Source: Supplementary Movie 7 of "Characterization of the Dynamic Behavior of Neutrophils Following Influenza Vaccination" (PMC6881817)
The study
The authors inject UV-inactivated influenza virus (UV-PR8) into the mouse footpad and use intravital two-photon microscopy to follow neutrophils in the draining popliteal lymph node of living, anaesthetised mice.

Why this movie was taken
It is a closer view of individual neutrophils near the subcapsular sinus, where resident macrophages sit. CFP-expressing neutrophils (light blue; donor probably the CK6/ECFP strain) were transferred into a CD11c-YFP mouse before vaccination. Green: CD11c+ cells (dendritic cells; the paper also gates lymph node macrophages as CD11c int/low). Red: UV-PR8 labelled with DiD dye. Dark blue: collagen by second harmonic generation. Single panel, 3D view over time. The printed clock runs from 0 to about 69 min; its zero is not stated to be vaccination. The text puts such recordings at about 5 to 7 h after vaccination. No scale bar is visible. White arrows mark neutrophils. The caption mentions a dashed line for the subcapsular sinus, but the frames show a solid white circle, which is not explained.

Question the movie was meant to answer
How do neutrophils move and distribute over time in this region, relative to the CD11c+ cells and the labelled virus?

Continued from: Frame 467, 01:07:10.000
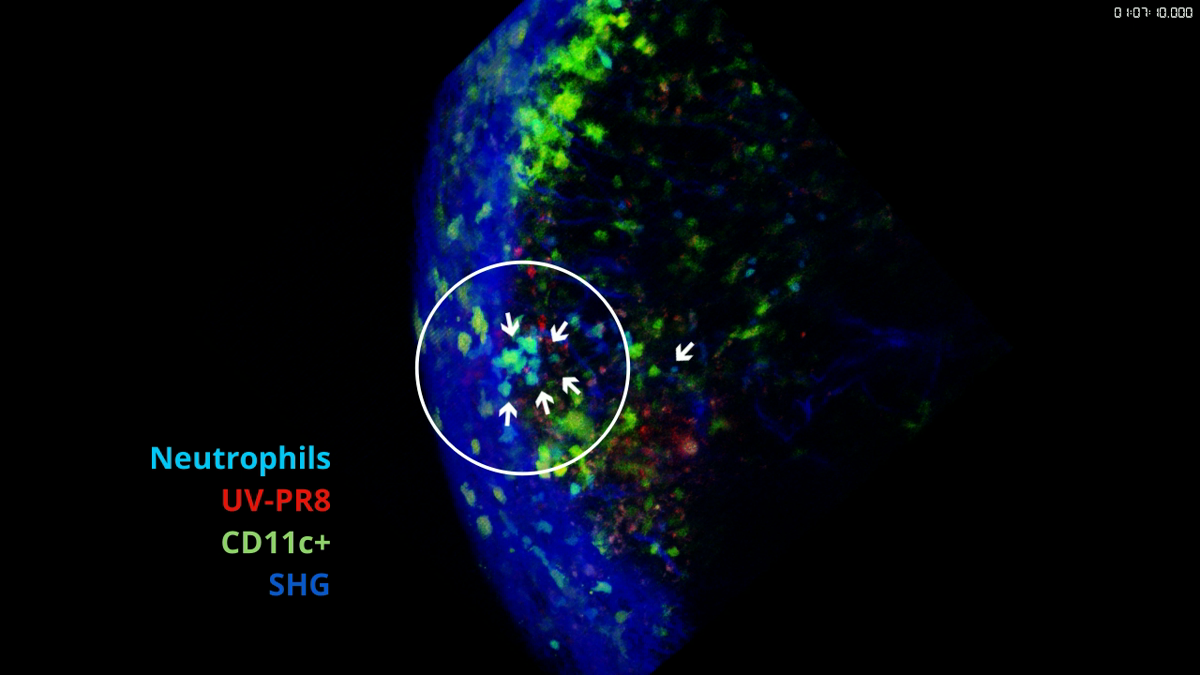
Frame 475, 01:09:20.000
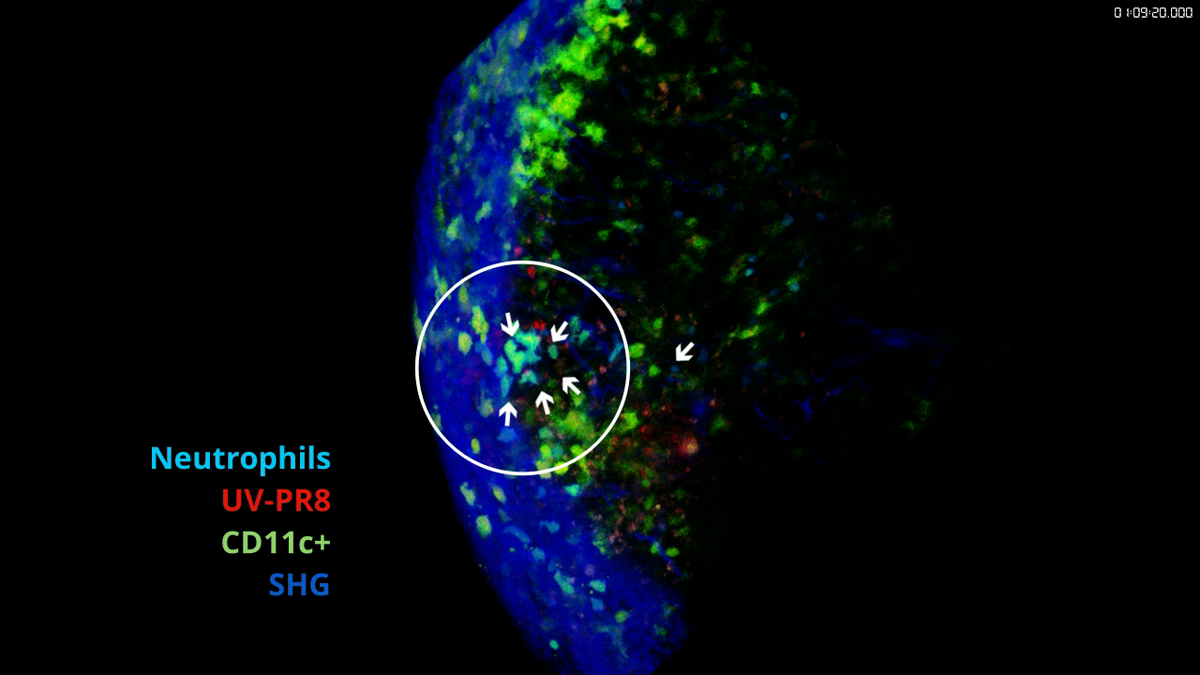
The neutrophil swarm holds its site at the virus-bearing margin while its members keep changing shape and contacts. Over these two minutes the upper CFP+ cells stay packed into a lobed mass, but narrow gaps open around it. The rounded cell on its lower, capsule side lengthens, and another lower cell now looks separate. Nearby CD11c+ cells stay fixed, so this is probably continued actomyosin-driven crawling within an adhesive, chemoattractant-rich site rather than dispersal.

Recruitment may be continuing from the deeper side. A CFP+ cell beside a stationary CD11c+ cell appears to elongate and shift about one cell length toward the swarm, and other CFP+ bodies between them become clearer. Two time points cannot prove their identity or a shared attractant.

The neutrophil beside the distant upper CD11c+ band is no longer visible, having moved or changed depth. Virus deposits persist beside the swarm. The movie therefore ends with local accumulation near antigen, but its trigger and any virus uptake remain unresolved.

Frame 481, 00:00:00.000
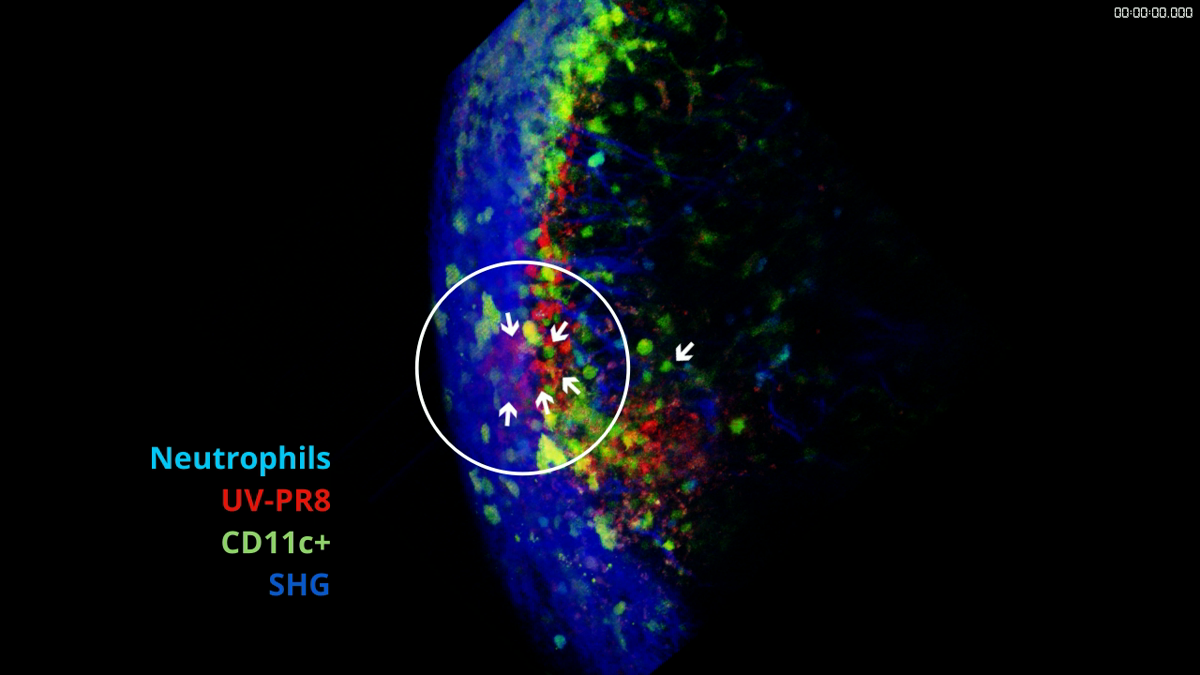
The clock has returned to zero, so the neutrophils did not disperse: this is the starting state again, and it allows a direct before-and-after comparison. The arrows now mark the future swarm site, where virus-bearing and CD11c+ cells line the margin and no CFP+ cluster is present. Sixty-nine minutes later, a compact neutrophil swarm occupies that stretch.

The nearly continuous UV-PR8 band is reduced to scattered spots by the end. Its signal falls smoothly everywhere, halving in about 15 to 20 minutes along the margin and about 28 in the deeper deposit, and it is almost gone even along the upper band, where no swarm forms. Bleaching of DiD is therefore the leading explanation, and the loss cannot be credited to neutrophil clearance or to death of the holders.

The CD11c+ cells differ: the rounded one at the swarm site is no longer recognisable, while similar cells over the capsule and in the parenchyma keep their size and brightness, so something more local happened there. In other work, influenza vaccination causes necrosis of lymph node macrophages, independently of neutrophil recruitment (PMC6413714). Loss of a virus-holding cell could thus have helped call neutrophils in, but no death is shown here.

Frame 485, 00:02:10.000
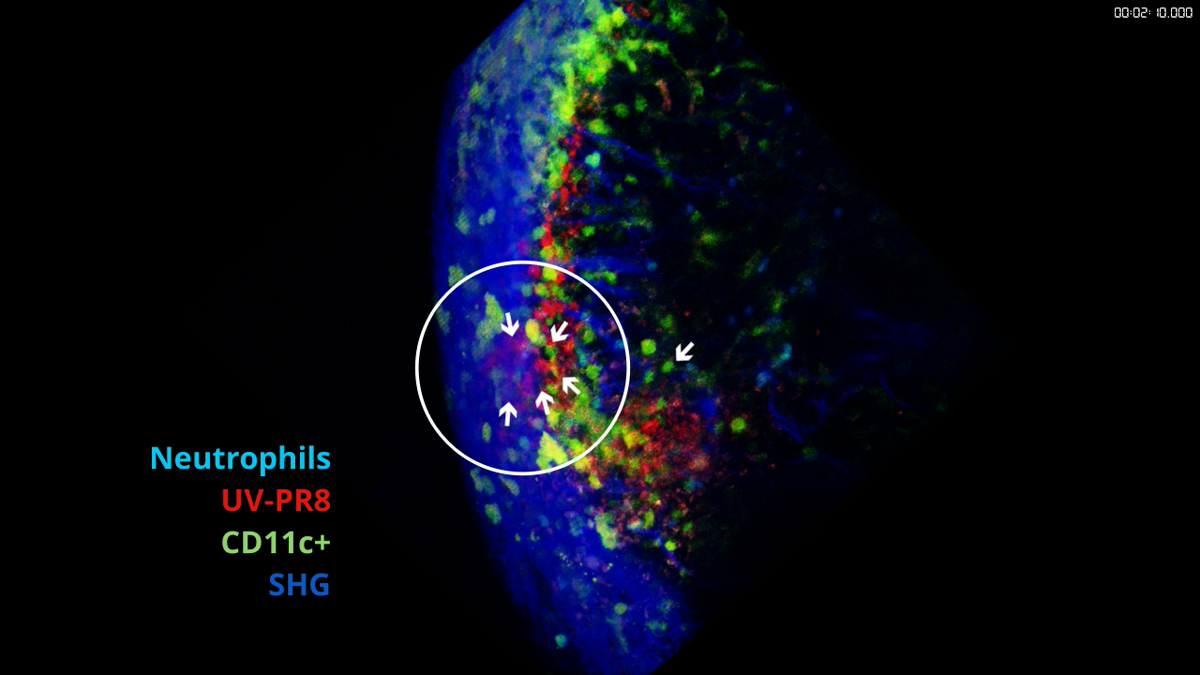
At the stretch of margin where the swarm will later form, nothing has started yet: this is a replay of the first two minutes, so it adds a baseline rather than an independent result. Between the arrows, virus-bearing and CD11c+ cells keep their arrangement, shifting together only with slight tissue drift, and UV-PR8 signal persists under the capsule. No CFP+ cluster is present. Any trigger is therefore either not yet active or not visible with these labels, and virus presence alone does not produce immediate swarming.

Faint CFP+ bodies just inside the band shift little relative to neighbouring CD11c+ cells. They may be nearby neutrophils, but they cannot be linked to the later swarm. The bright neutrophil at the upper band again goes from oval to lobed and edges against the drift, consistent with local probing. The isolated deeper arrow points to a stationary CD11c+ cell with only weak CFP beside it, so no approach has begun there.

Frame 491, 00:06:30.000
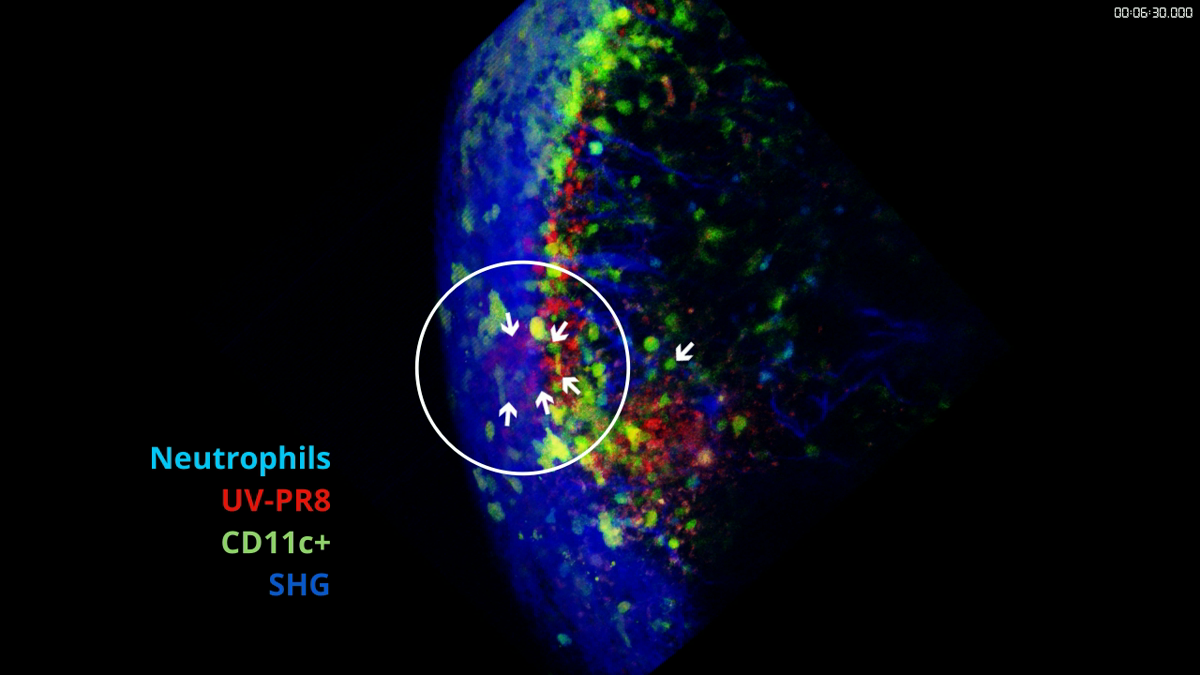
The future swarm site stays quiet for another four minutes, so neutrophil recruitment there has not visibly begun. No CFP+ cluster forms among the arrows, and the local CD11c+ cells keep their spacing while the tissue drifts slightly as a whole. The rounded, bright CD11c+ cell at the site's upper edge is still intact in outline. A narrow streak where the CD11c-YFP and UV-PR8 signals coincide becomes more distinct as the tissue drifts, consistent with virus held in or against a CD11c+ cell that tilts into view, though depth projection could also overlay the two.

UV-PR8 still lines the margin; small differences in its brightness are no larger than a slight depth shift could cause. The faint CFP+ bodies just inside the band show no directed approach, and the CD11c+ cell at the isolated deeper arrow moves only with the drift. The upper neutrophil repeats its extend-and-round-up step along the band, so neutrophils nearby can crawl, but nothing here shows them being drawn to this site yet.

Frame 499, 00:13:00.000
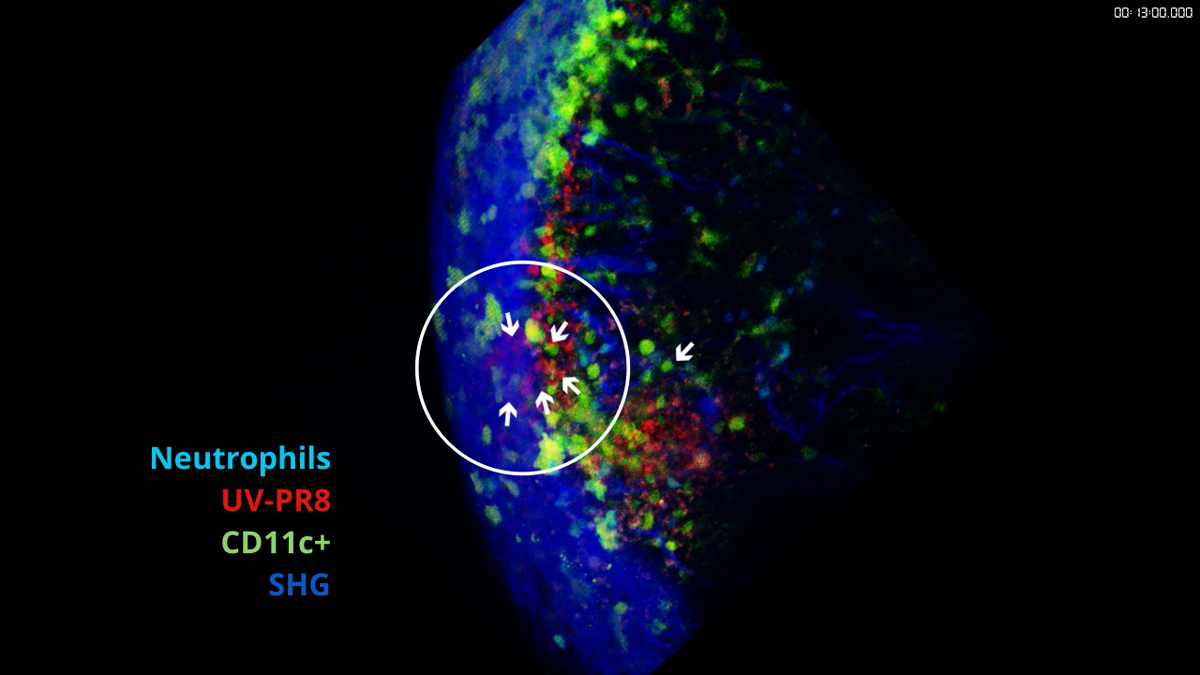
The neutrophils have still not gathered at the future swarm site, and the cells there hold their arrangement. The narrow streak where CD11c-YFP and UV-PR8 coincide shortens and is reduced to a few spots by 13 minutes. A CD11c+ cell could be retracting a process, but the streak was clearest when the tissue drift was greatest and fades as the tissue returns, so a thin structure tilting out of view is the simpler reading. It is weak evidence for damage.

The rounded CD11c+ cell just above keeps its outline and the small CD11c+ cell beside it remains in place. CFP+ bodies inside the band look more elongated and distinct, yet none crosses toward the arrows. The CD11c+ cell at the isolated deeper arrow moves only with the drift.

Beyond the circled region, along the margin, one neutrophil does travel: it crawls between one and two cell lengths to the tip of a long CD11c+ process and overlaps it there. Deeper, a CFP+ body leaves its neighbour and slides along a collagen strand. Neutrophils are therefore motile around the site before any recruitment to it.

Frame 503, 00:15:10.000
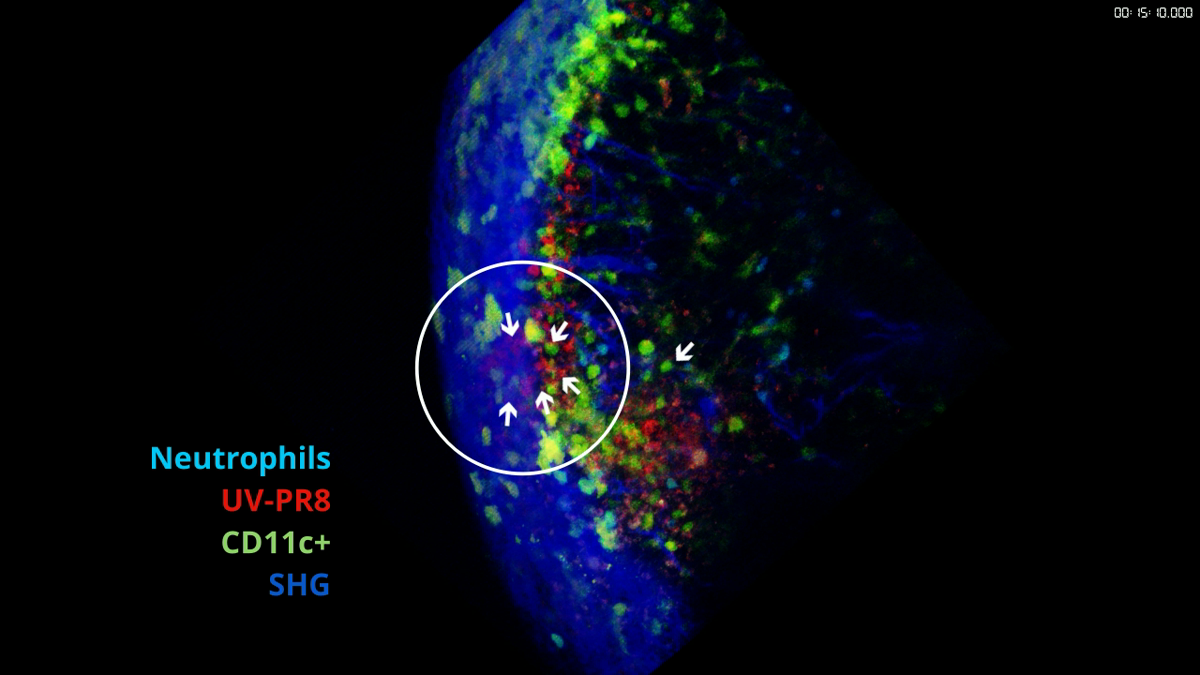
Neutrophils are still not entering the future swarm site, but CFP+ cells around it are remodelling. The pair just inside the virus band separates slightly: the slim neutrophil nearer the band shortens a little, while its inner neighbour becomes rounder and more distinct. Neighbouring CD11c+ cells hold position, so this is probably local protrusion and retraction rather than attraction to virus.

Farther along the capsule, just beyond the circled region, a small CFP+ body moves clear of the large CD11c+ cluster, and the neutrophil that crawled in over the preceding minutes stays pressed against the tip of the CD11c+ process and brightens. Its traceable path makes it a true arrival rather than a change in depth, and neutrophils are therefore collecting along another stretch of the margin first. By the deep collagen, the elongated CFP+ body continues its slide along the strand, away from the cell it parted from.

At the site, the streak of coincident CD11c-YFP and UV-PR8 remains only as spots, while the rounded CD11c+ cell and its small neighbour stay intact. Nothing visible there yet distinguishes it as a target.

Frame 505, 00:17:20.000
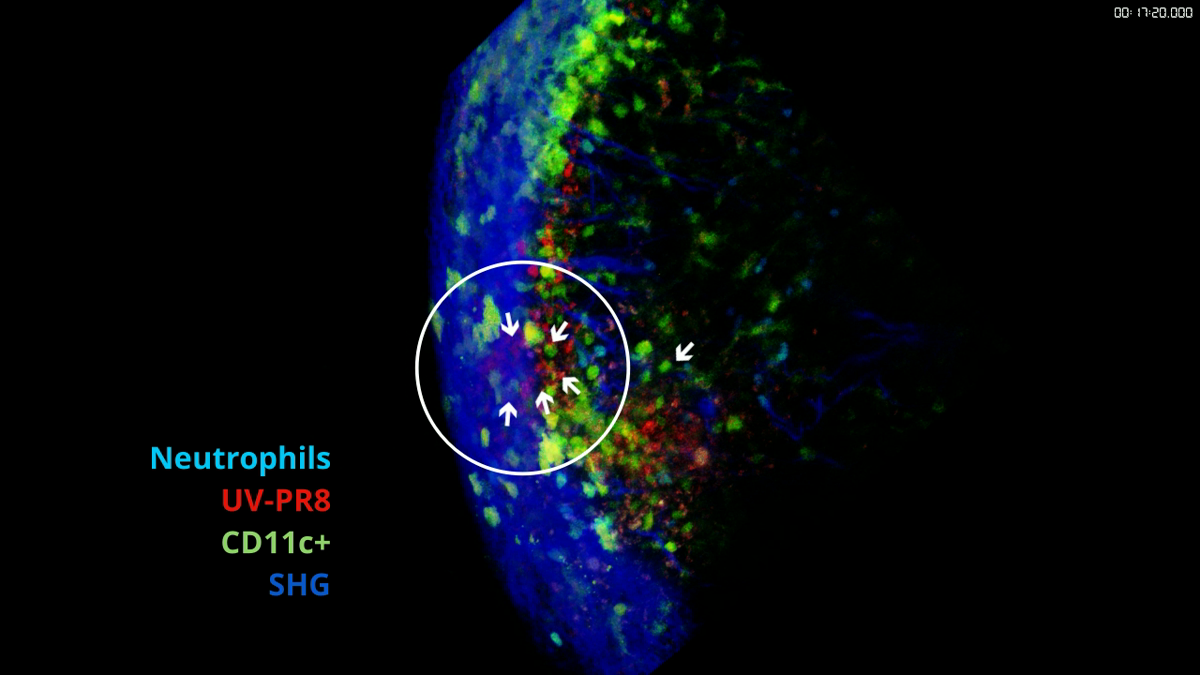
Neutrophil recruitment to the future swarm site has still not begun by 17 minutes. No CFP+ cell crosses into the arrowed stretch. The rounded, bright CD11c+ cell there and its smaller neighbour keep their outlines and spacing, so there is no visible sign of a virus-holding cell breaking up.

Just inside the band, the slim neutrophil appears to stretch again beside its rounder neighbour, while both stay level with the same CD11c+ cells. Probably it is extending and retracting a protrusion in place rather than answering a directional cue.

Farther along the capsule, the small CFP+ body is still present and hardly shifts, and the neutrophil at the tip of the CD11c+ process reshapes while staying there, so both are holding rather than passing. A diffuse haze drops out across the whole field in this step, but the collagen fibres keep their place and peak brightness, so the tissue did not change depth and the cells' persistence can be trusted. The CD11c+ cell at the isolated deeper arrow stays put, with no clear CFP+ approach.

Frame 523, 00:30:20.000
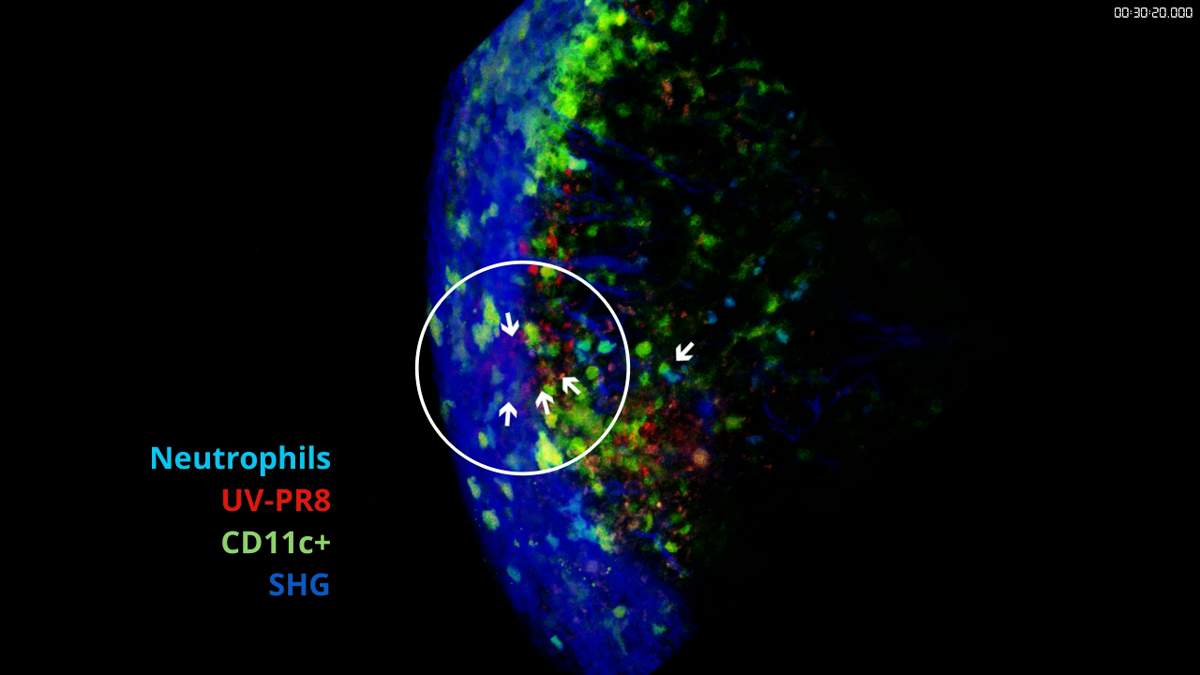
Neutrophils begin to close in on the margin from the parenchyma. One, distinct at the edge of the deeper UV-PR8 deposit from about 20 minutes, crawls to the nearly stationary CD11c+ cell at the isolated arrow and touches or overlaps it. A second slips past another CD11c+ cell at the circle's edge and advances about two cell lengths to the neutrophil pair inside the band, most of it after 26 minutes. Chemoattraction or chance encounters could explain either, and depth projection leaves true contact unproven.

At the future swarm site the rounded CD11c+ landmark has become slightly smaller and dimmer, by about a tenth to a seventh, while a similar CD11c+ cell in the parenchyma is unchanged. That could be the start of a local loss, retraction or tilt; a faint CFP+ body is just becoming visible beside it. UV-PR8 thins here, but it does so everywhere, as bleaching would.

Just beyond the circle, the neutrophil that had been at the CD11c+ process joins others at about 22 minutes in a persistent, irregular CFP+ patch along the virus margin. Accumulation therefore starts patchily, outside the later swarm site.

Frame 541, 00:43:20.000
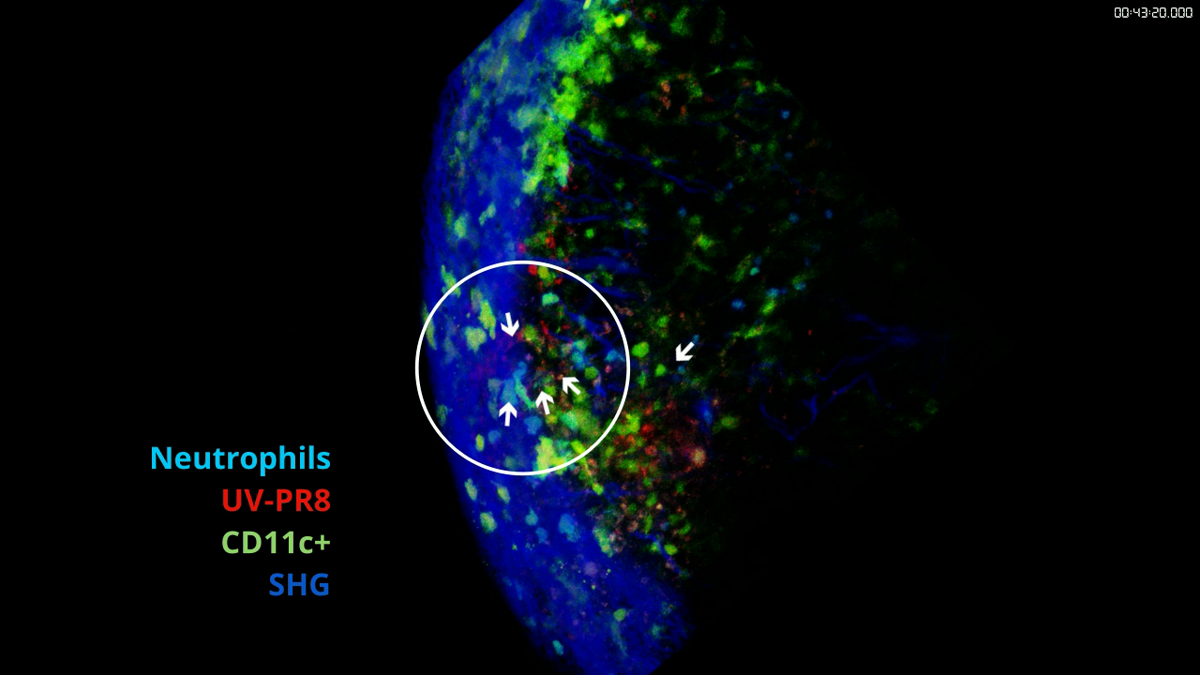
Neutrophils now enter the future swarm site one at a time before they cluster. The first emerges at about 32 minutes between the rounded CD11c+ landmark and its small neighbour, then crawls about one and a half cell lengths along the margin and toward the capsule by 41 minutes. From about 37 minutes another leaves the large CD11c+ cluster below and climbs the margin, and by 43 minutes it has reached the first, beside a third body on the capsule side. Local CD11c+ cells stay put. A first arrival that amplifies recruitment, for example through LTB4, is plausible, but no relay is visible.

The CFP+ patch beyond the circle breaks up at the same time, and several bodies shift along the margin toward the large CD11c+ cluster. It is a likely second source, although the cells cannot be followed through that cluster.

The neutrophil at the isolated arrow passes its CD11c+ cell and keeps going, reaching the inside of the circle by 43 minutes, so that encounter was brief. The rounded CD11c+ landmark has lost about a third of its area but is still present, so its complete loss is not needed to start recruitment.

